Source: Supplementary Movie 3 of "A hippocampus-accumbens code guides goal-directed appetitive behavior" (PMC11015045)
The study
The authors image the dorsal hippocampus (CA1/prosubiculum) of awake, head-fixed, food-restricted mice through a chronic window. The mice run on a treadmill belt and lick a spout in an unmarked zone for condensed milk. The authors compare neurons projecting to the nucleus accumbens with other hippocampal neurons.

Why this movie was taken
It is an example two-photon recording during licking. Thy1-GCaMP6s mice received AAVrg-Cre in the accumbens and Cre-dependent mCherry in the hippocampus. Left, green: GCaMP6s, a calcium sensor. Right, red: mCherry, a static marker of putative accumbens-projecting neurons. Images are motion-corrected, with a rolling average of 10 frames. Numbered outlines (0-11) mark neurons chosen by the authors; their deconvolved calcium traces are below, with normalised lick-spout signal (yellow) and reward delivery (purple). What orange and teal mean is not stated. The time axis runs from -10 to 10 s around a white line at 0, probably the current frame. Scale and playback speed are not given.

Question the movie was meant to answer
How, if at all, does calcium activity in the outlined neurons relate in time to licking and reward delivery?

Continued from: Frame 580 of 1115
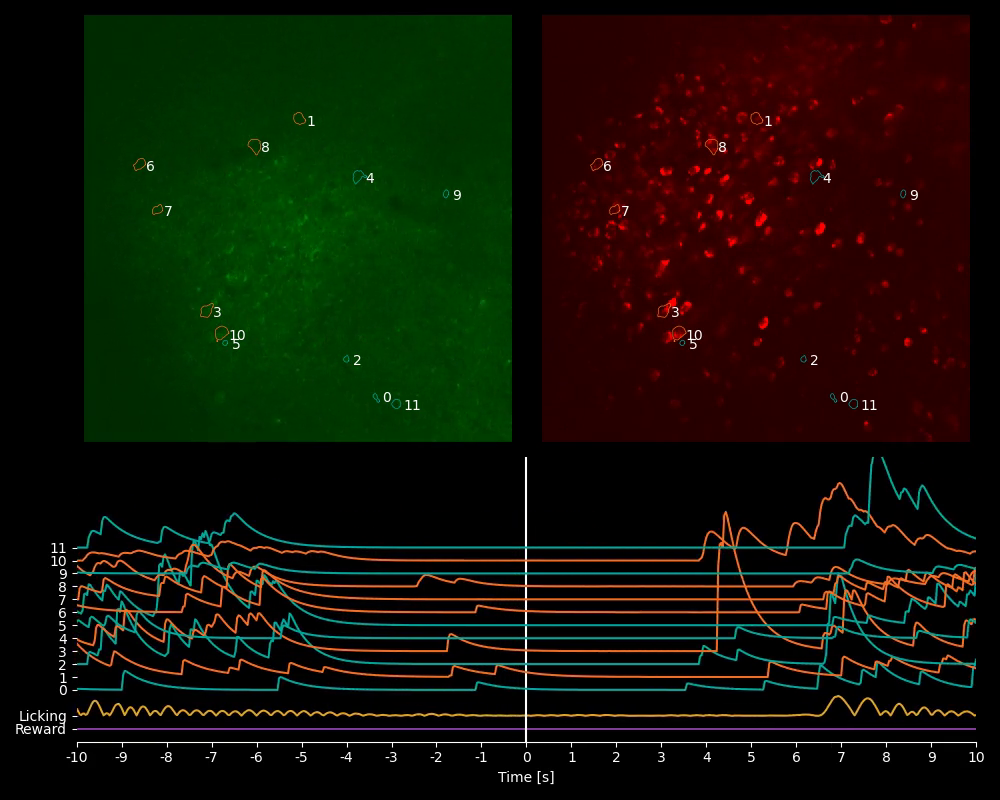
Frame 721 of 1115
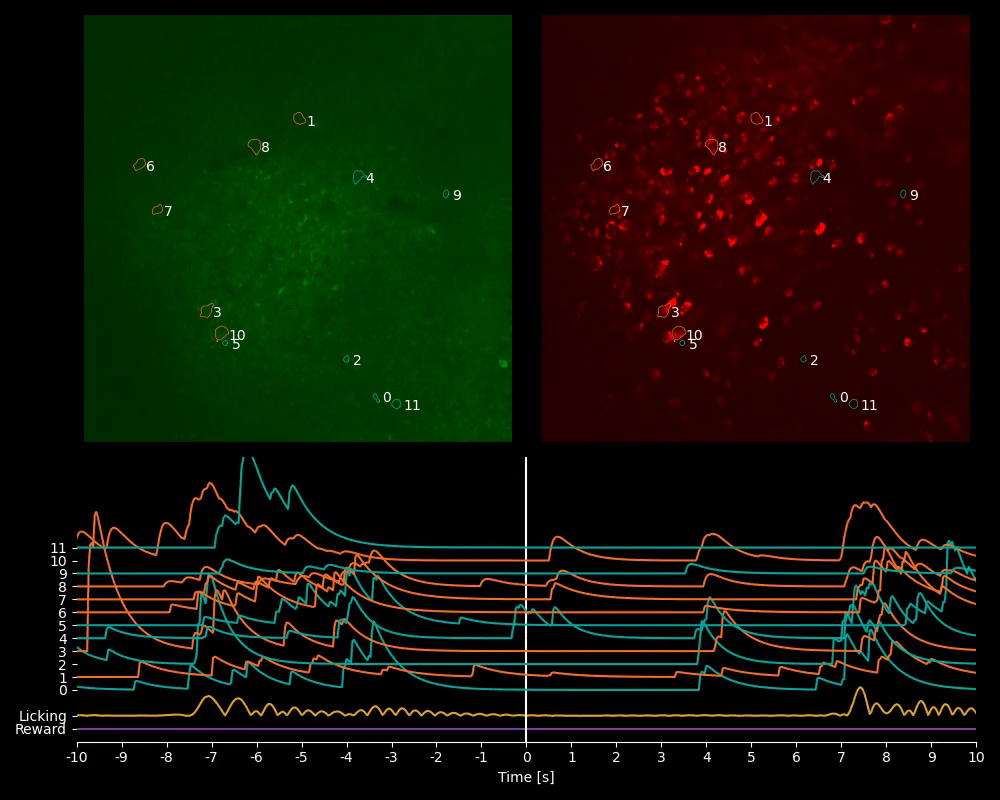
The hippocampal network has run through an ordered build-up, a lick bout and a return to near quiet. Neurons 10 and 2 fire more than 2 s before clear licking and 3 surges about 0.4 s later; 10 keeps firing in steps and peaks near the first strong lick. Neurons 8 and 6 join just before licking, most others at its onset, and 11 only then, surging around the second strong lick. Different cells thus cover different phases, which suits a position or approach sequence better than a common lick signal.

Both groups then fire repeatedly through weak licking for about 3-4 s before calcium clears, and the somata of 3 and 10, bright around the bout, dim. With licking nearly absent, 5, 1 and 8 fire singly and 4 is rising now.

The trace ahead shows 10, probably 2, then 3 firing again about 3 s before the next bout, joined by 0 and 4. That recurrence supports a repeatable pre-lick state, though running and position remain unseen. Reward stays flat.

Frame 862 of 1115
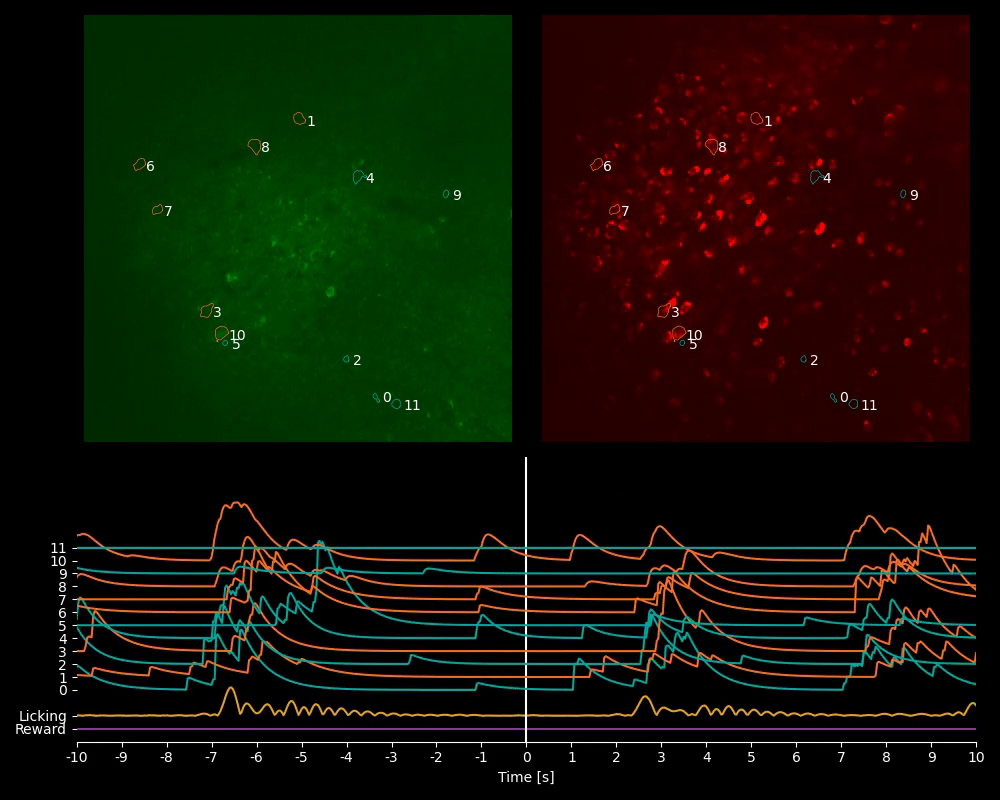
The hippocampal network has completed another cycle of pre-lick firing, broad recruitment and near quiet, but with changed membership. Several cells of both groups, including 10, 3 and 0, fire about 3 s before licking, as the trace predicted. Neuron 10 then surges just before the main spout deflection, slightly after some unmarked cells. Unlike in the previous bout, 11 stays silent throughout, so neither licking nor bout entry reliably recruits it. Unmarked neuron 5 is silent at bout onset, then climbs in steps and peaks about 2 s after the strongest lick, when its soma also brightens strongly; 4 fires repeatedly but stops about 0.6 s earlier. Calcium then clears in both.

With licking absent, 10, 4 and 0 and marked 6 and 7 fired together about 1.2 s ago. A similar small group event occurred over 6 s before this bout, so I should weaken the "repeatable pre-lick state": such events may be background population bursts as well as approach. Two unoutlined somata below the centre are bright, one as a ring, consistent with GCaMP6s being excluded from the nucleus. Reward stays flat.

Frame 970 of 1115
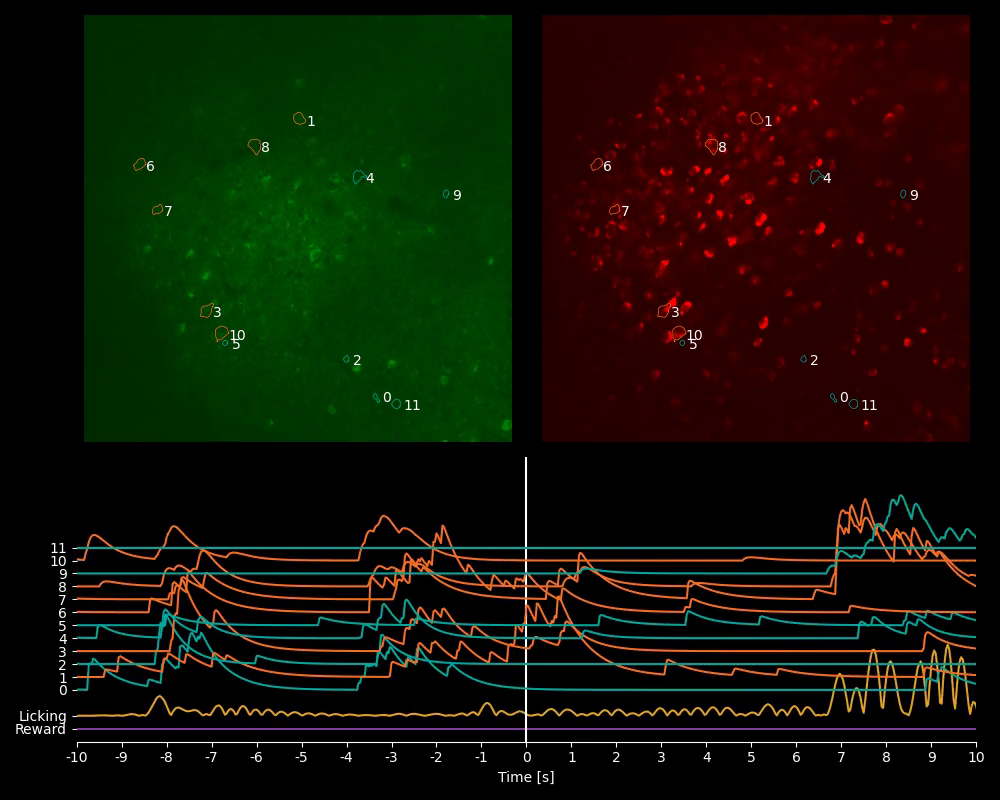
The hippocampal network has fired in two broad bursts about 4-5 s apart, and they relate to licking differently. Neurons 10, 4 and 0 fire about 1.5 s before the first moderate lick, and both groups join around it. In the second burst, 10, 0, 4 and several marked cells rise together while the spout is almost silent, nearly 3 s before a small lick. Yet across the whole field the active somata of both bursts resemble those of the third lick bout (pattern correlation about 0.6), so one ensemble can fire with or without licking. Broad recruitment is therefore not a signature of bout onset, as I had framed it; approach, position or a spontaneous population burst could produce it.

Unmarked cells and 10 then relax, while mCherry-positive 6 keeps firing through shrinking steps, 3 adds rises and 1 climbs in the last half second. The same cells fired in this order after the third bout, and the field as a whole steps through that earlier pattern (correlation up to 0.78). The network is probably repeating a trajectory, perhaps through the same stretch of belt, but position is unseen. GCaMP6s brightens in somata between 7 and 3 and below 2, while the earlier ring-shaped soma dims; mCherry changes little. Reward stays flat.

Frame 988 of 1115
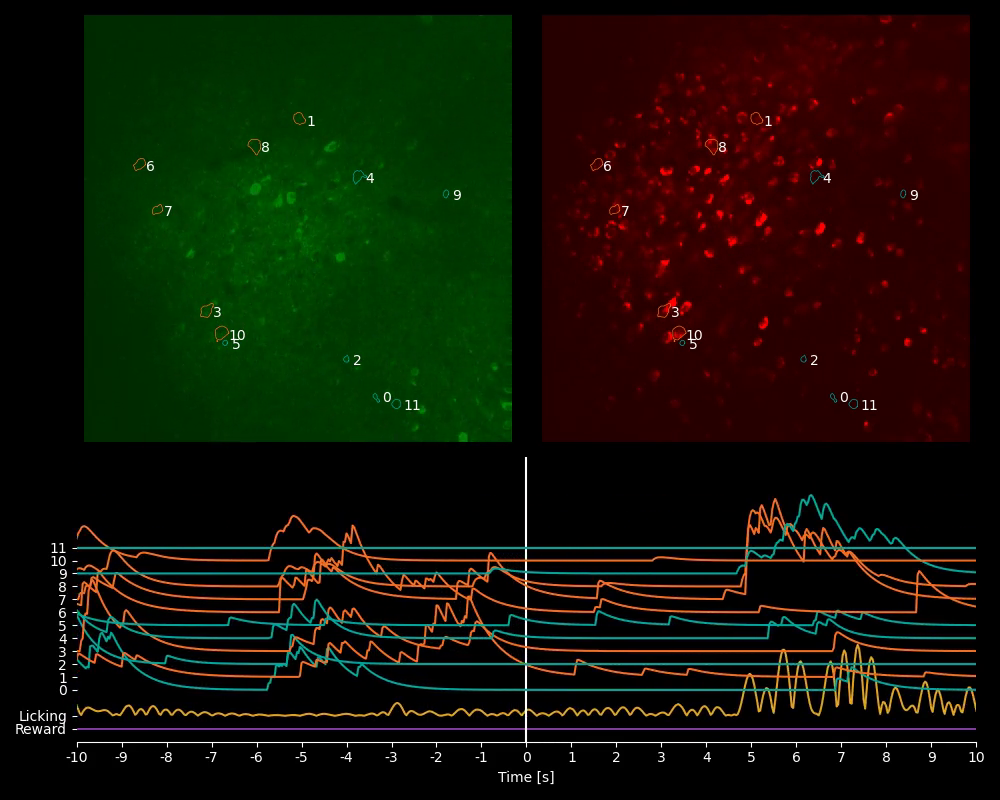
The outlined putative projection cells fire once more together and then stop. Neurons 1, 3 and 6 add steps about 1.2 s ago, and 7 and 8, which had returned to baseline, rejoin between about 1.4 and 0.7 s ago; all then decline smoothly as spiking largely stops and calcium is cleared. Unmarked 9 and 4 add small transients just after, and 5 about 0.3 s ago, while 0, 2, 10 and 11 stay flat. The same marked cells fired together, with small events in 5, 4 and 9, around the strong lick seen before frame 340. Here the spout signal stays low, so that group event does not need a strong lick.

Activity has not left the network: over about the last second GCaMP6s brightens in unoutlined somata below 8 and between 8 and 4, while the somata between 7 and 3 and below 2 dim. The whole-field pattern now best matches the one around that earlier lick (correlation 0.65), so this turnover probably continues a repeated sequence rather than random background firing. mCherry changes far less than GCaMP6s, favouring calcium entry over a focus shift; position could drive the sequence but is unseen. Reward stays flat.

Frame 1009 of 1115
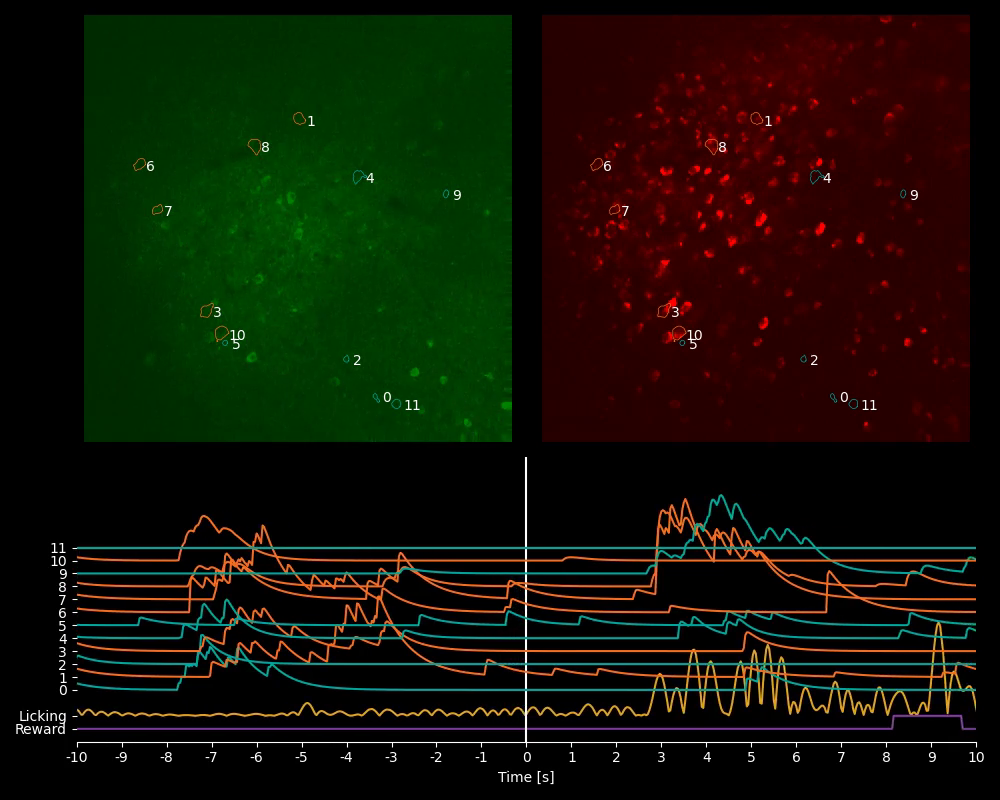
The outlined neurons stay near baseline while the spout signal remains low and rhythmic, broken by brief firing in both groups. mCherry-positive 1 fires about 0.9 s ago; 6 and 7 then rise almost together with unmarked 5, about 0.4 s ago, and 8 adds a slight rise. Each makes one small rise and starts to decay, so these are probably short spike groups, perhaps from shared input, rather than renewed sustained output.

Unoutlined somata below 8 and between 8 and 4 dim as calcium clears, while one between 10 and 2 brightens as a ring and others brighten to the right of 2, so turnover continues with mCherry largely steady. This turnover is ordered: the field-wide pattern best matches that of the sparse period between frames 355 and 370 (correlation about 0.6). The outlined cells that fire are only partly the same, so the repeat is carried mainly by cells outside the chosen set. The mouse may be passing the same place again, but neither running nor position is shown. Reward stays flat.

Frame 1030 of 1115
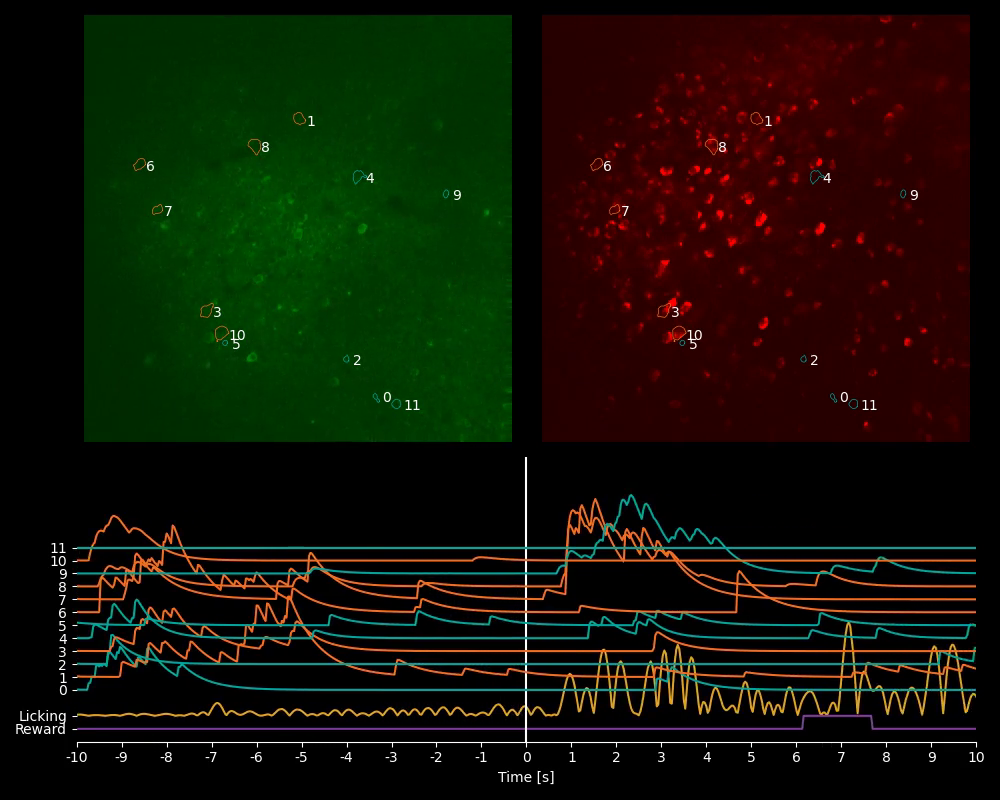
The hippocampal network stays in sparse firing, with no broad build-up among the outlined neurons. mCherry-positive 1 rises slightly about 1.5 s ago, 10 about 0.2 s later, unmarked 5 about 0.9 s ago and 1 again about 0.5 s ago. These small, staggered events are probably brief spike groups rather than shared drive, and the spout signal stays low throughout. Neuron 10's event recalls its earlier pre-lick firing but is tiny.

Among unoutlined cells, GCaMP6s brightens in somata below 4 and beside 7 while several near 11 dim. The one below 4 overlaps an mCherry-positive soma, so putative projection cells outside the chosen set are active too. mCherry barely changes, favouring turnover over a focus shift. The field-wide pattern has moved on to resemble the entry into the earlier bout dominated by 7, 8 and 9 (correlation about 0.5), although strong licking has not yet begun here. The network therefore continues along the repeated sequence before licking starts, which fits position or approach better than feedback from the spout. Reward stays flat.

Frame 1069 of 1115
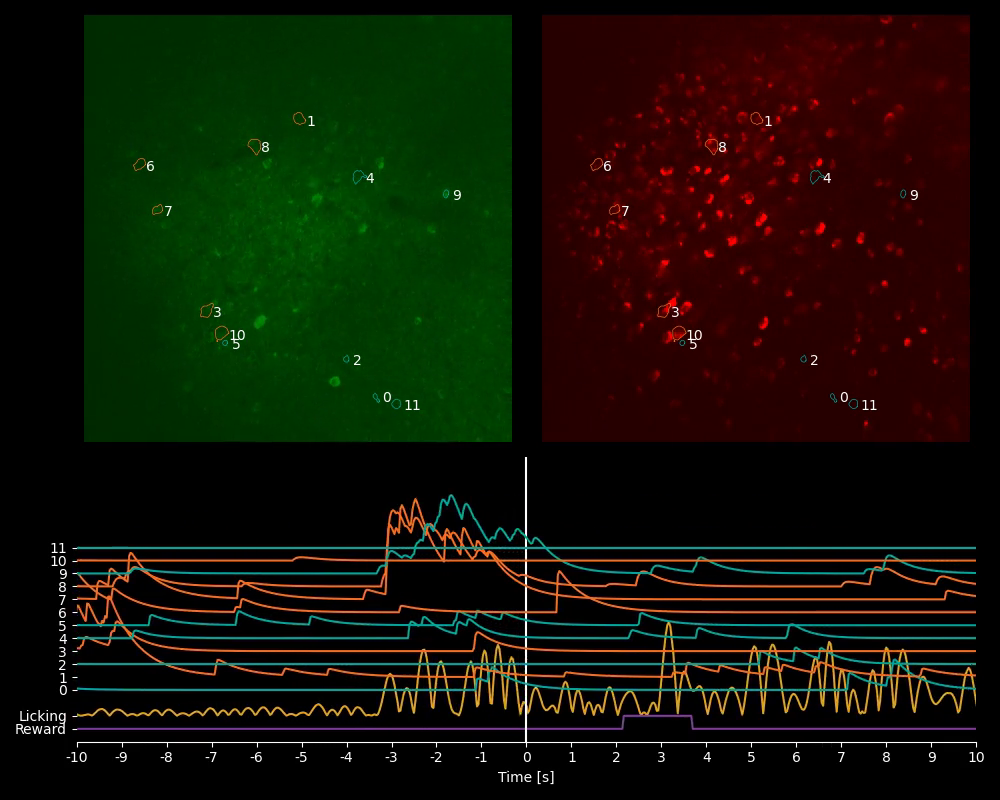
The hippocampal network has met a vigorous lick bout with strong, selective recruitment. Neuron 7 gives a small rise about 0.3 s before the spout deflection begins; then 7 and 8 surge almost together near the first strong lick, with no milk yet delivered. Both fire repeatedly, then relax as contacts weaken. Unmarked 9 begins near onset but peaks about 1.6 s later, and its soma is now bright. My "staggered" ensemble thus fits 9, not the pair 7 and 8.

Neurons 4 and 5 join with small mid-bout rises, and 3, 0 and 1 only in the late lick group; 2, 10 and 11 stay flat. This membership resembles the earlier 7-8-9 bout, and so does the field beyond the outlines: its pattern best matches that of the earlier bout (correlation about 0.6). A recurring ensemble is therefore well supported, reached again after the same preceding sequence. Position on the belt or context is a likely basis, since in other dorsal CA1 recordings place cells tile a treadmill belt [PMC12229891], but position is unseen here.

Unoutlined somata right of 3 and between 2 and 0 brighten by well over half, far more than local mCherry changes. Reward stays flat.

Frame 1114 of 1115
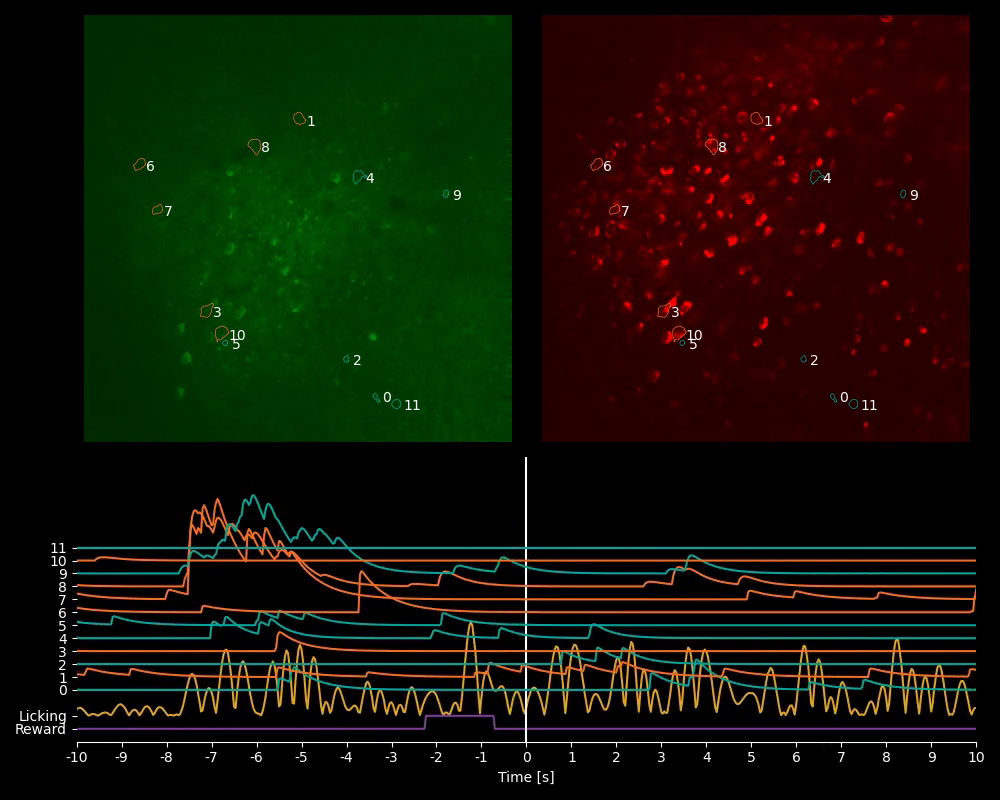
The mouse receives its first reward of the movie, and the outlined neurons show only small, staggered calcium transients around it. Unmarked 4 rises about 0.15 s after delivery starts, then 8 and 5 within roughly 0.2 s. Neuron 8 had already made a small rise before the milk came, so not all of this need be triggered by it. Neurons 9 and 4 fire again, and mCherry-positive 1 adds small steps after the single strong lick; 0, 2, 3, 7, 10 and 11 stay flat.

Neuron 6 jumped alone 1.5 s before delivery, as after the earlier unrewarded bout, which strengthens the recurring sequence and rules out milk as its cause. Next in that earlier pass, with no milk, 9, 8, 1, 4 and 5 fired, the same cells that fire now, and the whole field resembles that moment (correlation about 0.55 just after delivery, 0.4 now). These transients therefore need not be a milk response; in 8 they are much smaller than before. GCaMP6s meanwhile brightens in unoutlined somata left of 10 and dims in 9 and the soma between 2 and 0.

Across the movie, activity often accompanies licking bouts without following each lick; one reward cannot separate milk from licking or position.

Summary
Pyramidal neurons of dorsal CA1/prosubiculum admit calcium when they spike, and GCaMP6s reports it; mCherry marks putative accumbens-projecting cells. Times below are recording seconds, at 10 frames per second of the trace axis. Both groups fire broadly around lick bouts near 1, 10 and 26 s. Marked 6 and 1 then keep firing, and most marked cells fire together near 32 s, just before a strong lick that recruits few others. Activity turns sparse. The bout at 40 s is dominated by 7, 8 and 9, while 10 stays silent. Firing spreads after further licks near 47 s, then largely stops by 53 s. From about 62 s, 10, 2 and 3 fire before licking at 64.6 s. More cycles follow, including a broad burst near 93 s with almost no licking. At 103.6 s, 7, 8 and 9 return. The only milk arrives at 109 s, with small, scattered transients. One caution: "weak licking" after bouts may partly be ringing from signal filtering, because the trace forms regular low arches about 0.3 s apart that often fade smoothly; firing during it may not accompany real contacts.

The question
The movie answers partly. Activity in both groups often clusters around lick bouts but does not follow each lick. Some cells fire before licking (frame 721: 10, 2 and 3, over 2 s ahead), some surge near onset (frame 1069: 7 and 8) and others come later. Strong licks can recruit few cells (frame 340), and broad firing can occur with little or no licking (frames 1 and 970). Milk cannot have caused any of the earlier bursts, because it comes only at the end (frame 1114). The cells active after it also fired at the matching point of an unrewarded sequence, so no reward response is shown. Without running or position, and with twelve chosen cells, neither cause nor a group difference is established.

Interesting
First, activity from about 28 to 48 s recurs in the same order from 94 to 111 s. This holds across the whole field, where the best-matching earlier moment moves steadily forward (correlations mostly 0.4-0.8), and mCherry images show no comparably ordered match. Outlined cells agree: 6 and 1 fire persistently, the marked cells join together, 7, 8 and 9 surge, then 6 jumps alone. Licking differs between passes, so laps past the same places are my best guess. I am confident of the recurrence, less of its cause; many laps aligned to position and speed would test it.

Second, the broad bursts near 2, 10, 28, 80, 89 and 94 s share much of one ensemble, although the last has almost no licking. A place, movement or ripples could drive it. Simultaneous field-potential, running and pupil recordings could separate these.

Third, marked 6 and 1 outlast most unmarked cells after the bursts near 26 and 93 s, perhaps prolonging drive to the accumbens. Confidence is low, since unmarked 5, 9 and 11 also fire persistently elsewhere. Event durations across all cells, then axon imaging and timed silencing in the accumbens, would test it.

